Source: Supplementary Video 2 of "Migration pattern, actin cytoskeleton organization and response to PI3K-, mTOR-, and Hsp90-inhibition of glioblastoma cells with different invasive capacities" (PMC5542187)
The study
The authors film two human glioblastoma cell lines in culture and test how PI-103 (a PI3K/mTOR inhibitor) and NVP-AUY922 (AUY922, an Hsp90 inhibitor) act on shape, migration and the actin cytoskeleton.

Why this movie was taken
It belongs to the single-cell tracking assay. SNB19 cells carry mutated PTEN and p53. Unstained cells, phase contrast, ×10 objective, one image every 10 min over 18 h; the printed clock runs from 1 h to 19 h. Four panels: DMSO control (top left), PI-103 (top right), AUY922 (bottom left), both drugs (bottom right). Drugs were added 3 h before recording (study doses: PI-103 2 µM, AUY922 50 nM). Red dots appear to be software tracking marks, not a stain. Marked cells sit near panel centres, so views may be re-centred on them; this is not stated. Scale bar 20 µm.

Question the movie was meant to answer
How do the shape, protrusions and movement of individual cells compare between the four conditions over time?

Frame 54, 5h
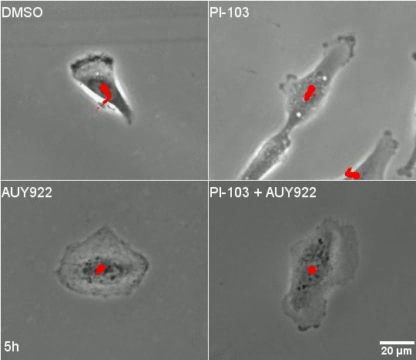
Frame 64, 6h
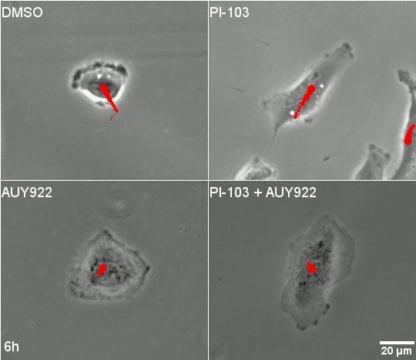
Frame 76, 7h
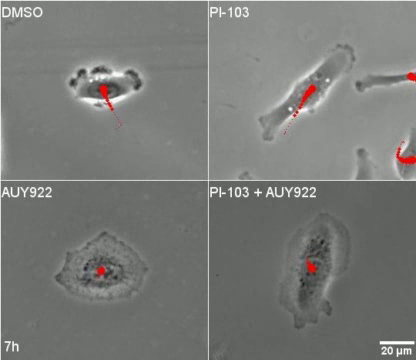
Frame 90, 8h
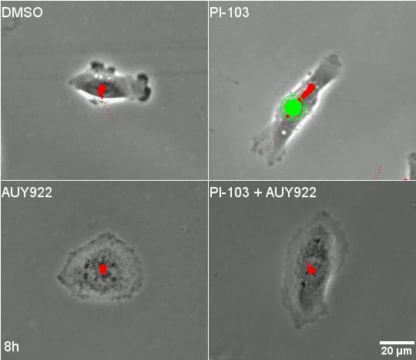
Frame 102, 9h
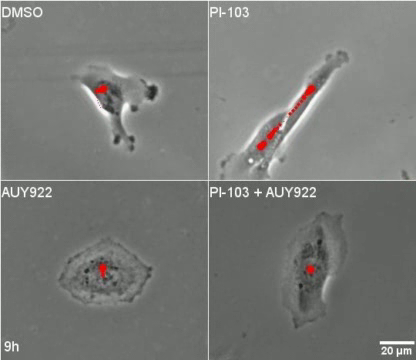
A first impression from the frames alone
Slender rear processes shoot back along the path the control cell has just travelled. Seen: after the tail snaps in, a knobbed process appears within about ten minutes and lies on the track line (frame 70). About two hours later another process of nearly 20 µm shoots out close to the same track direction (frame 95) and forks into two ruffling feet (102). At 3-4 h the cell had likewise re-protruded to almost the same spot its earlier tail held. Established: retracting cells often leave membrane fibres, and some other cell types respond to footprints they have deposited. Inference: SNB19 cells may keep a spatial memory of their trail, with fibres, residual adhesions or deposited matrix serving as rails for fast re-extension. This would explain the speed and the repeated rear placement better than random Rac activation, but a rear protrusion in an almost straight-moving cell overlaps its track fairly often by chance.

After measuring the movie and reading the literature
Control glioma cell re-extends processes over old ground
One control brain-tumour cell repeatedly grew thin processes back over ground it had covered before, and after its single filmed division one of the two daughters grew a process along nearly the same line its mother's process had taken about three hours earlier; what guided it is untested.

The tests that would settle cause cannot be run on this movie: nothing is labelled, and there is one tracked control cell. The chance test that could be run did not support trail memory at the frames claimed.

The control SNB19 cell is multipolar and slow, with lobes and thin tails that come and go. I aligned its re-centred panel to dish marks. The processes described are real. After the tail snaps in at 61-63, a knobbed process appears at 70/71, about 40 min later rather than ten. At 95 a 17 um process appears in one 10-min step and later forks, one foot landing about 5 um from the old tail foot. The left tail had earlier re-grown along its former axis.

Of four mother processes traced, two lie on the track when they appear (0.8 and 1.1 um) and two are 6.5-6.8 um off. The frame 97 process overshoots the corner of the track. Most of the ground behind so slow a cell is old footprint: turning processes at random within 60 degrees does as well in 12-44% of cases, and the footprint masks contain track dots, which favours the claim. No fibre was visible beforehand. Ordinary rear re-protrusion is enough for these frames.

A later sequence is more suggestive. Another rear process, at 125-129, leaves a faint line at 131 and two faint spots on it from 135, where nothing was visible in frames 79-119. After the one division filmed, one of two daughters sends out a process. At 167 it points at the first spot but stops about 4 um short; by 169 it covers it, ending near where the second spot had been before fading. Its midline lies 0.7 um from the mother's, about the size of the registration error. Ten-degree turns fit worse (1.8 and 2.5 um), but a straight line fits almost as well (1.0 um), so a shared bend is not shown. An unrelated spot also came and went, so debris remains possible.

The PI-103 panel shows retraction along a strand, not a repeat. In the DK-MG movie, by eye only, the control cell shows no such process and one AUY922 cell re-extends a tail once.

The source text, Fig 1, Fig 3 and supplement do not treat this in what I read. The kind is known: daughters re-spread along retraction fibres (PMC7614879), cells return to their footprints (PMC8257581), and protrusions extend over exosome deposits (PMC7190671). What is left is one suggestive case in one glioblastoma lineage.

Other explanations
1. Chance plus cell geometry: about 60% for the claimed frames, about 30% for the daughter. For: rear-sector null not beaten; only one daughter event. Against: 10-deg rotations of the daughter's process fit worse (1.8, 2.5 um).
2. Visible substrate mark guiding mother and daughter: about 10%. For: scratches elsewhere on the dish. Against: nothing on the line in frames 79-119. An invisible mark is not excluded.
3. Tail stretched passively from a fixed adhesion: about 35% for the small knob at 71, near the retracted stub of 63; under 10% for 95.
4. Spots are settling debris: about 30%. For: unrelated spot C at (127,99) appears from about 145 and is gone by 201; A keeps darkening; B is near noise. Against: both appear on the line soon after the retraction.
5. Registration or re-centring artefact: about 5% for overlap as such, but the 0.7 um figure is about the size of the registration error.

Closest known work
PMC7614879 (opened), nearest: daughters re-spread along retraction fibres to re-occupy the mother's footprint; oncogenic Ras severs fibres. Same: a daughter returns to the mother's ground. Left as new: one example in an SNB19 glioblastoma cell where the mother's process had retracted from view before rounding (133) and a single long process came back about 3 h later.
PMC8257581 (opened): MDCK footprints of fibronectin and laminin bias whole-cell motion to visited ground, on micropatterns.
PMC7190671 (opened): HT1080 protrusions extend toward and over exosome deposits, then cells migrate along them.
PMC10431708 (opened): fibroblast membrane tracks guide MDA-MB-231 cells.
PMC10826056 (search abstract only): glioblastoma cells make migrasomes.

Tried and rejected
Mask contours merged red tracking dots into the cell, so tips and midlines were read from aligned images or traced by row; the same masks still feed the footprint test, biasing it toward the claim. Automatic midlines failed on the left tail and partly on 95; hand tracing was used. Process choice was by hand, without blinding, and lateral lobes were not scored. Averaged background at 37-53, 63-69 and 77-93 showed no fibre, although a similar contrast display shows the line at 131. Two of three control points for the spots were not obtained (script stopped on a point outside the frame). The dip along the line at 147-161 (-1.4) is probably mostly spot A. PI-103 registration failed over long spans (correlation 0.12-0.32), so no distances are claimed there. The PI-103 bulb at 167-175 looked like a second re-extension, but it moves inward.

